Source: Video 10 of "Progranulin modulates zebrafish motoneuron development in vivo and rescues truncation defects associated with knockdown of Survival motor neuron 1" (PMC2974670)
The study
The authors inject zebrafish embryos at the 1- to 2-cell stage with morpholinos (MO, which block translation of a chosen gene) and/or mRNA, and study the effects of progranulin (PGRN) on motoneurons and swimming. One target is smn1, whose human counterpart is mutated in spinal muscular atrophy.

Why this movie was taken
It is one of a set of touch-response and avoidance-swimming tests comparing treatments. The printed label reads "smn1 MO+ zfPGRN-A mRNA": embryos co-injected with smn1 morpholinos and zebrafish progranulin-A mRNA (methods: 9 ng MO, two MOs together, and 100 pg mRNA), filmed at 48 hpf. Companion movies show smn1 MO alone and smn1 MO with human PGRN mRNA. The view is a single greyscale panel of whole embryos, with no fluorescent marker described. Frame interval, scale and the way touch was delivered are not stated.

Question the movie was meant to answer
How do embryos given both smn1 MO and zfPGRN-A mRNA behave when touched, and do they swim away?

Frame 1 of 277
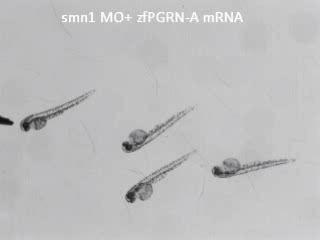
Four 48 hpf zebrafish embryos are at rest, each carrying a complete escape circuit about to be tested from the skin inward. In normal embryos of this age, touch on the head excites trigeminal sensory neurons (Rohon-Beard neurons serve the trunk), which drive hindbrain reticulospinal cells such as the Mauthner neuron. These recruit spinal interneurons and motoneurons, whose axons make the segmental trunk muscles contract: first a fast bend away, then alternating left-right bends that propel the fish.

In other work, loss of Smn, needed for assembling RNA-protein complexes, leaves motor axons truncated or abnormally branched, weakening the last link to muscle. Zebrafish progranulin-A, a secreted growth factor supplied here as mRNA, might support those axons; swimming is the functional readout, since the axons themselves cannot be seen.

The embryos have pigmented eyes, rows of melanophores and fairly straight trunks and tails, so gross body form gives no obvious reason for failing to swim. They lie on their sides over large yolks, as is common before the swim bladder inflates. A dark tip, probably the touch probe, sits just in front of one embryo's head without clear contact. No trunk is bent, so no escape is visible yet.

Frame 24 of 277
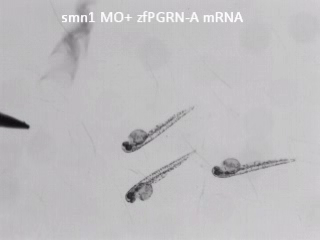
The touched embryo fires its escape circuit and swims away, so in this animal the pathway works from head skin to trunk muscle. It stayed still while the probe hovered near its head, then left within about four frames of the tip overlapping the head, which points to touch rather than water movement as the trigger. Trigeminal input to the hindbrain is the likely route.

The first turn is caught at frame 22, when the trunk is a blurred S beside the tip: one region is bent hard one way while the next already bends the other. By frame 24 the embryo has swung from facing the probe to heading away from it, trailing a fan-shaped smear that probably superimposes several tail positions within one exposure. That fits a strong escape bend followed by rapid left-right bending, rather than a single twitch. Motoneurons must therefore be activating trunk muscle strongly enough to generate thrust.

The three untouched embryos keep their postures, so the response belongs to the stimulated animal. This is consistent with PGRN-A supporting motor output despite smn1 knockdown, but attributing it to rescue needs the MO-alone comparison.

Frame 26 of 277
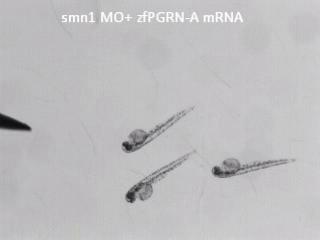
The touched embryo carries its escape through to full avoidance: it has swum out of view, leaving the stimulus behind. It was still blurred by tail motion near the edge of the field, and by the next distinct image it was gone. The unchanged picture in between looks like a repeated video frame, so it isn't evidence of a pause in swimming.

An isolated startle bend would mostly turn the body. Covering this distance probably takes repeated tail strokes. In other work, these come from spinal circuits in which excitatory interneurons drive motoneurons on one side while glycinergic commissural neurons inhibit the other. Enough motor axons must therefore be reaching working muscle along the trunk to keep up thrust, though coasting may have covered the last stretch.

The other three embryos stay still, so the swimmer's wake did not visibly trigger them. Their silence doesn't indicate paralysis, because they have not yet been touched.

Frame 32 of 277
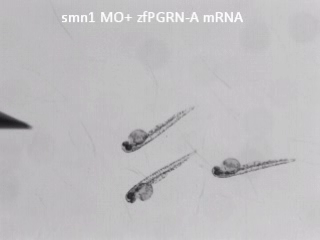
The three remaining embryos stay at rest, with heads, trunks and tails unchanged, and the swimmer does not return. The probe shifts back and forth but stays well short of any head, so no new touch has been delivered and this interval doesn't test their motor output.

Their stillness does provide a quiet baseline, with no spontaneous bending visible against which a touch response could be confused. In other work, the spontaneous coiling of the early spinal network has largely faded by 48 hpf, and embryos mostly wait for sensory input before swimming. The moving probe also fails to set them off by sight or water movement at this distance. Visually evoked startle normally appears only at around three days, so the lack of reaction is expected and need not reflect smn1 knockdown.

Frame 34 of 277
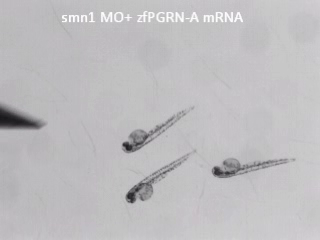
The three remaining embryos stay at rest, with no head, trunk or tail changing position, so their escape circuits have still not been engaged. The probe has begun to advance toward them, its tip blurred by motion, but open water still separates it from the nearest head. Whatever flow it pushes ahead has not visibly triggered a bend.

In other work, hair cells of the ear and lateral line are already present by 48 hpf, but fast startle to sound or water movement matures later than the touch response. Skin contact is therefore probably still needed to bring trigeminal input to threshold in the hindbrain. Their continued stillness says nothing yet about motor axons or about PGRN-A. The informative moment will be contact, when a second embryo could show whether the first animal's swim is typical of this treatment.

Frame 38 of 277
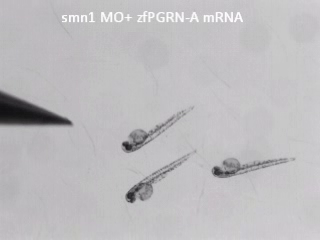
The three embryos remain at rest as the probe closes in, so their motor systems still await a trigger. The tip has moved steadily toward the nearest embryo but stops more than half a body length short of its head, and no head or tail in the group has shifted. An approach over this distance is evidently not enough to make them swim.

That fits a touch-gated response: in other work, trigeminal endings branch within the head skin and fire when the skin itself is deformed, so a probe still in open water should give them little drive. With the hindbrain escape cells probably unrecruited, spinal motoneurons have no command to swim, whatever the state of their axons. The stillness therefore neither supports nor weakens rescue by PGRN-A; it only shows that the nearest embryo is quiet before its likely test.

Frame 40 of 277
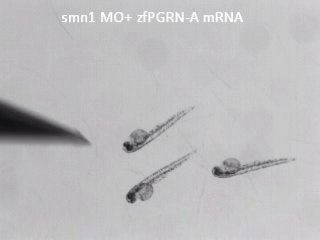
The three embryos still hold their resting posture, so the escape circuit has not visibly fired even though the probe has come to well under half a body length from the nearest head. The tip is now level with that head, but open water remains between them and the trunk and tail stay straight, with no bend or twitch.

In other work, the Mauthner cell and its partners give a nearly all-or-none command once sensory input crosses threshold, so the lack of even a partial bend probably means that threshold has not been reached. Any water pushed ahead of the tip seems too weak a stimulus for this embryo, in keeping with a response that depends on skin contact. Its motor axons and muscle remain untested, and the effect of PGRN-A in this second animal is still open.

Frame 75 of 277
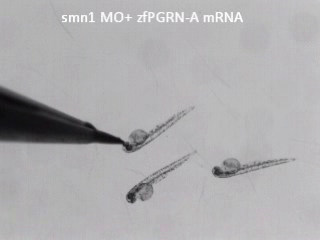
The second embryo stays at rest although the probe now reaches its head, so its escape circuit has not visibly fired. The tip crossed the last of the open water, met the outline of the head near the eye, and has stayed there for at least a dozen frames. The trunk and tail remain straight, and the head has not been pushed aside.

The first embryo left within about four frames of a similar overlap. This one may simply not have been touched firmly: the view is a projection, so the tip could lie above the skin, and an undisplaced head suggests little force. Trigeminal endings would then stay below threshold. If contact is real, the block could lie anywhere from skin sensation to hindbrain command to motor axons and muscle, and residual smn1 knockdown effects are only one possibility. The overlap also makes the first animal's moment of contact less certain than I implied. The two neighbours remain still and untested.

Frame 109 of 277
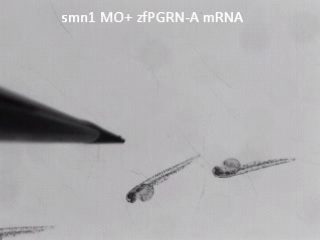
The second embryo now fires its escape circuit and swims off, so the working path from head skin to trunk muscle is not unique to the first animal. It stayed still under the probe until frame 92. At frame 93 the tail smears sideways while the head is still beside the tip: this is the opening bend. By frame 95 the trunk is a blurred S clear of the probe, and by 97 it lies about a body length away, heading past its neighbour with the tail beating. Its motoneurons must therefore drive muscle strongly enough for propulsion, which makes the fixed block I considered earlier unlikely. The tip had hovered over the head for about 30 frames, shifting it at most slightly at frames 83–85 and then easing back, so when touch became effective is unclear; light contact or a raised threshold could explain the wait.

The bout then winds down: the tail at the edge of the field is already sharp and straight by frame 105 and stays so at 109. Spinal swimming circuits normally stop on their own between bouts, so this need not mean weakness.

The nearest neighbour's tail swings slightly around a nearly fixed head, probably pushed by the wake. Two responders fit PGRN-A rescue, but the MO-alone comparison is still needed.

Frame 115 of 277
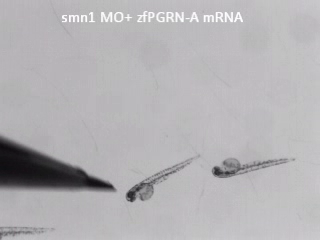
The third embryo stays at rest as the probe comes to within about a head's length of its snout, so its escape circuit has not visibly fired. Open water still separates tip from skin, and the trunk and tail hold the posture they had after the neighbour swam past. The earlier tail swing did not develop into a bout, which fits passive displacement by the wake and suggests that this much water movement does not drive the hindbrain to threshold. Its trigeminal endings have probably not yet been deformed, so its motor axons and muscle remain untested.

The second embryo's tail stays straight and still at the edge of the field, so its bout has ended without a visible restart. In other work, touch-evoked swims at this age are brief episodes that outlast the stimulus and then stop. Resting now therefore doesn't indicate fatigue or failing motor axons. The fourth embryo is also quiet and untouched.

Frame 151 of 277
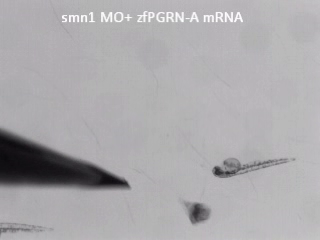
The third embryo fires its escape circuit and leaves the probe, making all three touched so far responders. It stayed still with the tip over its head from about frame 119 to 144. Contact was real well before the response: at frame 129 the body shifted and rotated abruptly, and by frames 137–139 it had been pushed about 4% of its length before settling partly back. Being pushed was therefore not enough by itself. The endings under the tip may have been too lightly deformed, or the sensory threshold may be raised; because the embryo fired after the push had eased, stronger pressure is not a sufficient explanation.

By frame 145 the whole body is a blurred hook beside the tip, consistent with a strong bend, so motoneurons must be recruiting trunk muscle over much of its length. By frames 147–149 it has reversed away from the probe, head leading and tail trailing toward the tip, and by 151 it lies nearly a body length off. The compact shape there probably reflects fast tail beating, curling or foreshortening, and doesn't show a shortened trunk.

The fourth embryo stays quiet despite the nearby swim. Consistent responses fit PGRN-A rescue, but touch strength varied and the MO-alone comparison is still needed.

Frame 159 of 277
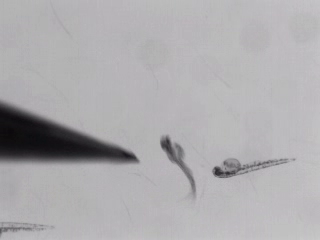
The third embryo keeps its swim bout going and turns sharply, so its spinal circuit is still driving the trunk after the first turn, with no new touch visible. Its compact, blurred body opens out by frame 155 to a normal length, confirming that the earlier shape came from bending, rotation or foreshortening. It then advances headfirst with its tail beating: the smeared tail at frame 158 becomes a clear curve by frame 159, which fits bending waves made by motoneurons recruiting successive muscle segments.

The new course takes it back across the front of the probe, closer to the tip than at frame 151, so this is vigorous swimming but not a straight flight. Looping paths can occur in normal embryos of this age, whose balance and posture control are immature. Uneven left-right motor drive left by smn1 knockdown is another possibility, and one path can't separate them.

The fourth embryo stays still as the swimmer passes close by, so it remains untested.

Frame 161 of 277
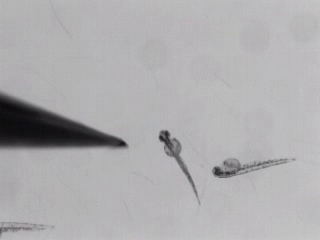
The third embryo's swimming slows or stops, suggesting that its spinal circuit has reached the end of the bout or a lull within it. The beating, curved tail of frame 159 is now straight and sharp along its length, and the head has advanced only slightly. Since frame 160 repeats the earlier picture, this rests on one new image, which could also catch the tail passing through midline. The probe is drawing back, so it is not what halts the fish.

The trunk relaxes to a straight line, with no bend left to one side, which weakens the idea of lasting left-right imbalance in motor drive without excluding it.

The embryo has also rolled: both eyes show, and the yolk lies beneath the trunk midline instead of off to one side. Swimming forces probably turned it, since balance reflexes are still immature at 48 hpf. The fourth embryo remains still and untested.

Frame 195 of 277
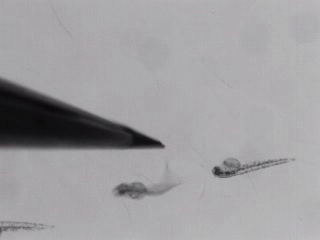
The third embryo fires its escape circuit a second time, so its sensory, hindbrain and motor pathway has recovered from the first bout and can drive another. After frame 161 it only drifts and rotates slightly without tail bending, which confirms that the earlier stop was the end of a bout, not a brief lull. The probe reached its head by about frame 177 and nudged the body slightly by 179, yet the embryo stayed in place until about frame 189 as the tip advanced farther over the head. As in its first trial, contact and response are separated by a wait. Further pressure on the trigeminal endings may have been needed, though a raised threshold remains possible.

By frame 191 it is a blurred shape already turned away, its tail smeared into a wide loop; by 193 the tail is a single curve, and by 195 a fan that probably superimposes opposite strokes as it swims clear of the tip. Motoneurons and muscle can therefore power renewed swimming after a short rest, with no obvious exhaustion of neuromuscular transmission. This strengthens the evidence for working motor output, but not for rescue itself. The second embryo's tail stays still, and the fourth embryo is quiet and untouched.

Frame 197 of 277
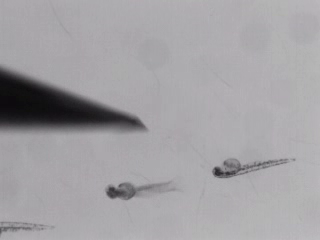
The third embryo is still swimming while the probe lifts away, so the beating continues without visible contact: the touch started the bout, and spinal excitatory and commissural neurons are probably sustaining it. The tail is a narrow forked smear, probably the two turning points of one stroke caught in a single exposure, and the head, now sharper, has advanced only about a tenth of a body length.

The fork is narrower than the fan at frame 195, but frame 196 repeats the previous picture, so this is one new image of a cycle whose width changes from stroke to stroke. It can't show that the bout is weakening. In other work, large primary motoneurons drive the strongest bends and the fastest swimming, while secondary motoneurons cover the slower range (PMC10656102). Which of them is active here can't be told from the tail's outline, and nothing yet points to fatigue.

The fourth embryo remains still and untested.

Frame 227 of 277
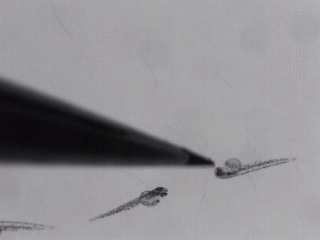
The third embryo turns hard and then ends its second bout. At frame 199 its trunk is a deep curve with the head swung through about a right angle, and by 201–203 the tail smears into broad fans while the head keeps turning the same way. By frame 207 it has nearly reversed heading and lies straight and sharp. Motoneurons must have driven strong bends late in the bout, away from the probe, before the network fell silent. Again it ends in a turn rather than a straight flight, as immature postural control or uneven motor drive could produce.

It then only drifts slightly and rolls, the yolk emerging to one side of the trunk with no tail bend, probably passive settling.

The fourth embryo stays quiet as the probe closes in. At frame 227 the tip reaches the edge of its head. The head and yolk shift slightly, but the shift begins around frames 221–225 while open water still separates them, so it is probably flow or bending of light near the probe rather than proof of contact. The trunk stays straight and no escape is visible yet.

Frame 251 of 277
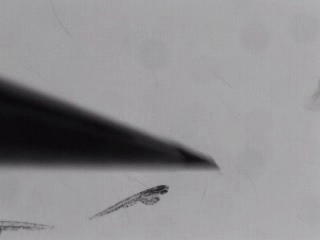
The fourth embryo fires its escape circuit and swims nearly out of view, so all four animals have now shown touch-associated propulsion. It held still with the tip over its head from about frame 229 to 244. The turn itself is caught at frame 245: the embryo is a compact blur beside the tip, its head swung away and its body turned across its resting axis. By frame 247 it is a streak pointing away from the probe, its heading reversed, and by 251 only a smear remains at the field edge. Hindbrain escape cells on the touched side probably drove motoneurons on the opposite side to make that turn.

The delay under the probe recurs in three embryos. Here the slight shift of head and yolk seen during the approach has gone by frame 231, and the body is not displaced again before it flees. So if the tip was touching, the contact was light; a raised sensory threshold, or a tip lying above the skin until late, remain possible.

The third embryo rolls slowly without tail bending, probably settling passively. Four responders show working motor output, consistent with PGRN-A rescue but not proof without MO-alone embryos.

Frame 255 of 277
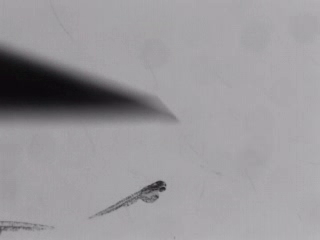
The fourth embryo completes its avoidance swim and leaves the field by frame 253, with no visible return by frame 255, so its motor output outlasted the first turn and carried it clear of the probe. As with the first embryo, motoneurons probably kept driving alternating trunk contractions, though the final stretch could have been a glide and the end of the bout can't be seen.

The third embryo makes no new swim. Its head shifts and rolls only slightly while the tail stays straight, which fits passive settling or flow from the withdrawing probe. The second embryo's tail also stays still at the field edge. Silence in both is expected of spinal circuits that rest between bouts without fresh sensory drive, and both have already shown that they can swim.

The probe is pulling away fast enough to blur, so neither animal receives a new touch and the interval doesn't test their motor output.

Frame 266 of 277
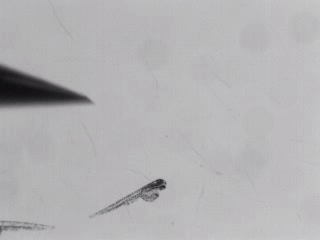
The two embryos still in view remain at rest, so their spinal circuits are not generating swim bouts without fresh sensory drive. The third embryo's trunk and tail stay straight, with at most a trace of drift. The second's visible tail doesn't beat, and neither the first nor the fourth embryo returns.

The third embryo has now been quiet since its second bout ended around frame 207. That is longer than the rest after its first bout, which ended in a new swim only once the probe was over its head again. This contrast strengthens the link between touch and swimming, and makes fatigue an unnecessary explanation for the silence. The probe is withdrawing, so motor output isn't being tested here.

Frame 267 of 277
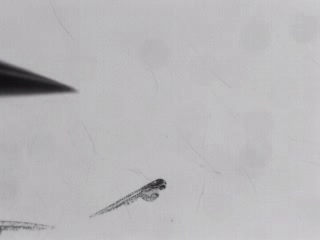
The two embryos in view stay at rest: the third embryo's head, trunk and tail hold the same posture, and the second's visible tail doesn't beat. Only the probe moves, backing away by roughly a fifth of a body length through open water, so neither animal's skin receives a new touch.

With no such input, hindbrain escape cells probably remain below threshold and the spinal swim circuits stay silent. The third embryo's straight trunk shows no sustained bend to one side, though a relaxed posture says little about the state of its motor axons. One frame step is too short to add evidence about fatigue or PGRN-A rescue; the informative results remain the earlier touch-associated swims.

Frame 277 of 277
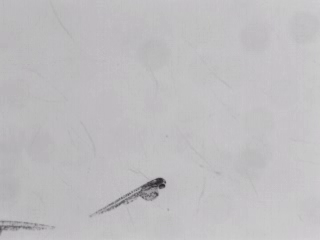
The two embryos in view end the movie at rest, their swim circuits silent as the last stimulus leaves. The probe has gone from the field by frame 277, and neither its retreat nor any flow it causes sets off a bend: the third embryo's trunk stays straight and the second's visible tail doesn't beat.

Across the movie, all four embryos swam once the probe was over their heads, and the third did so twice. Two left the field, the second stopped at its edge, and the third turned back on itself without leaving. Touch-evoked motor output is therefore present under smn1 MO plus zfPGRN-A mRNA, with avoidance clearest in the first and fourth. Three embryos hesitated under the probe, but wild-type embryos in the companion movie wait similarly, so the wait need not be an effect of treatment. In the companion movie of smn1 MO alone, all three embryos also swim when probed but end in view, so swimming alone doesn't show rescue; how far and how straight they flee is the better comparison. PGRN-A may support motor axons, but these can't be seen here, and knockdown may be incomplete.

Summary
Touch-evoked swimming runs from sensory endings in the skin, through hindbrain escape neurons and spinal circuits, to motoneurons and trunk muscle. All four 48 hpf embryos given smn1 MO plus zfPGRN-A mRNA engaged this pathway, though only their movement is visible. They rested as the probe approached, and each swam only once its tip overlapped the head. The first bent at frame 22 and was out of view by 26. The second, under the probe from about 61, began to bend at 93 and stopped at the field edge by 105. The third, under it from about 119 and visibly pushed from 129, fled at 145, looped, and rested from 161. It swam again by 191 after renewed overlap from 177, turned hard, and stopped by 207. The fourth, under it from about 229, turned at 245 and was gone by 253. S-shaped trunks and smeared tails indicate that motoneurons drove repeated, propulsive bending. Between bouts the embryos lay straight and quiet, as expected of spinal circuits without fresh sensory drive. Frame interval is unstated and most pictures are repeated once, so times are frame numbers good to about two frames.

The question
Embryos given both treatments do swim when touched: four of four responded. The first (frames 22–26) and fourth (245–253) swam out of view, the clearest avoidance. The second swam well clear but stopped at the field edge (93–105). The third swam vigorously twice, but looped back across the front of the probe (145–161), then turned and stopped within the field (191–207). Swimming alone does not show rescue: in the companion smn1 MO-alone movie all three embryos also swam when probed, but one circled out of and back into view and all ended in the field. Four wild-type embryos all eventually left their field, one of them only on its second touch. The treated embryos look intermediate, which fits partial improvement by PGRN-A. But the groups are small, touch is uncontrolled, fields differ in size relative to the fish (about 3 body lengths wide for wild type, 4 here, 4–5 for MO-alone), and knockdown and motor axons are not shown.

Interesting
1. Three embryos stayed still under the probe before swimming (about 30 frames in the second, 26 and 14 in the third's two trials, 16 in the fourth), the third even while its body was being pushed. Wild-type embryos in the companion movie waited about 10–28 frames, so the delay is clear but probably not specific to this treatment. Light or glancing contact is the simplest explanation. Calibrated touch with high-speed video and trigeminal calcium imaging, against controls, would test this.

2. The third embryo looped or turned back in both bouts (145–161, 191–207), in the second turning one way through about half a circle. One MO-alone embryo circled repeatedly, so looping may be a remnant of the knockdown. Uneven left-right motor drive is one possibility; its straight resting trunk weakly argues against lasting imbalance. Balance is another, since fish without a working utricle swim in circles (PMC10151581). Confidence is low, with one animal each. Tracking many embryos, then comparing motor axons on both sides and the ears of each, would test it.

3. The third embryo swam again after a short rest, with wide tail beats late in its second bout (199–205). Its neuromuscular transmission was not exhausted by the first bout, but this is weak evidence for PGRN-A: an MO-alone embryo apparently swam for about 100 frames without stopping. The knockdown may disturb steering more than endurance. Confidence is moderate for renewed swimming, low for the mechanism. Repeated timed touches with muscle recordings, compared with MO-alone embryos, would test it.

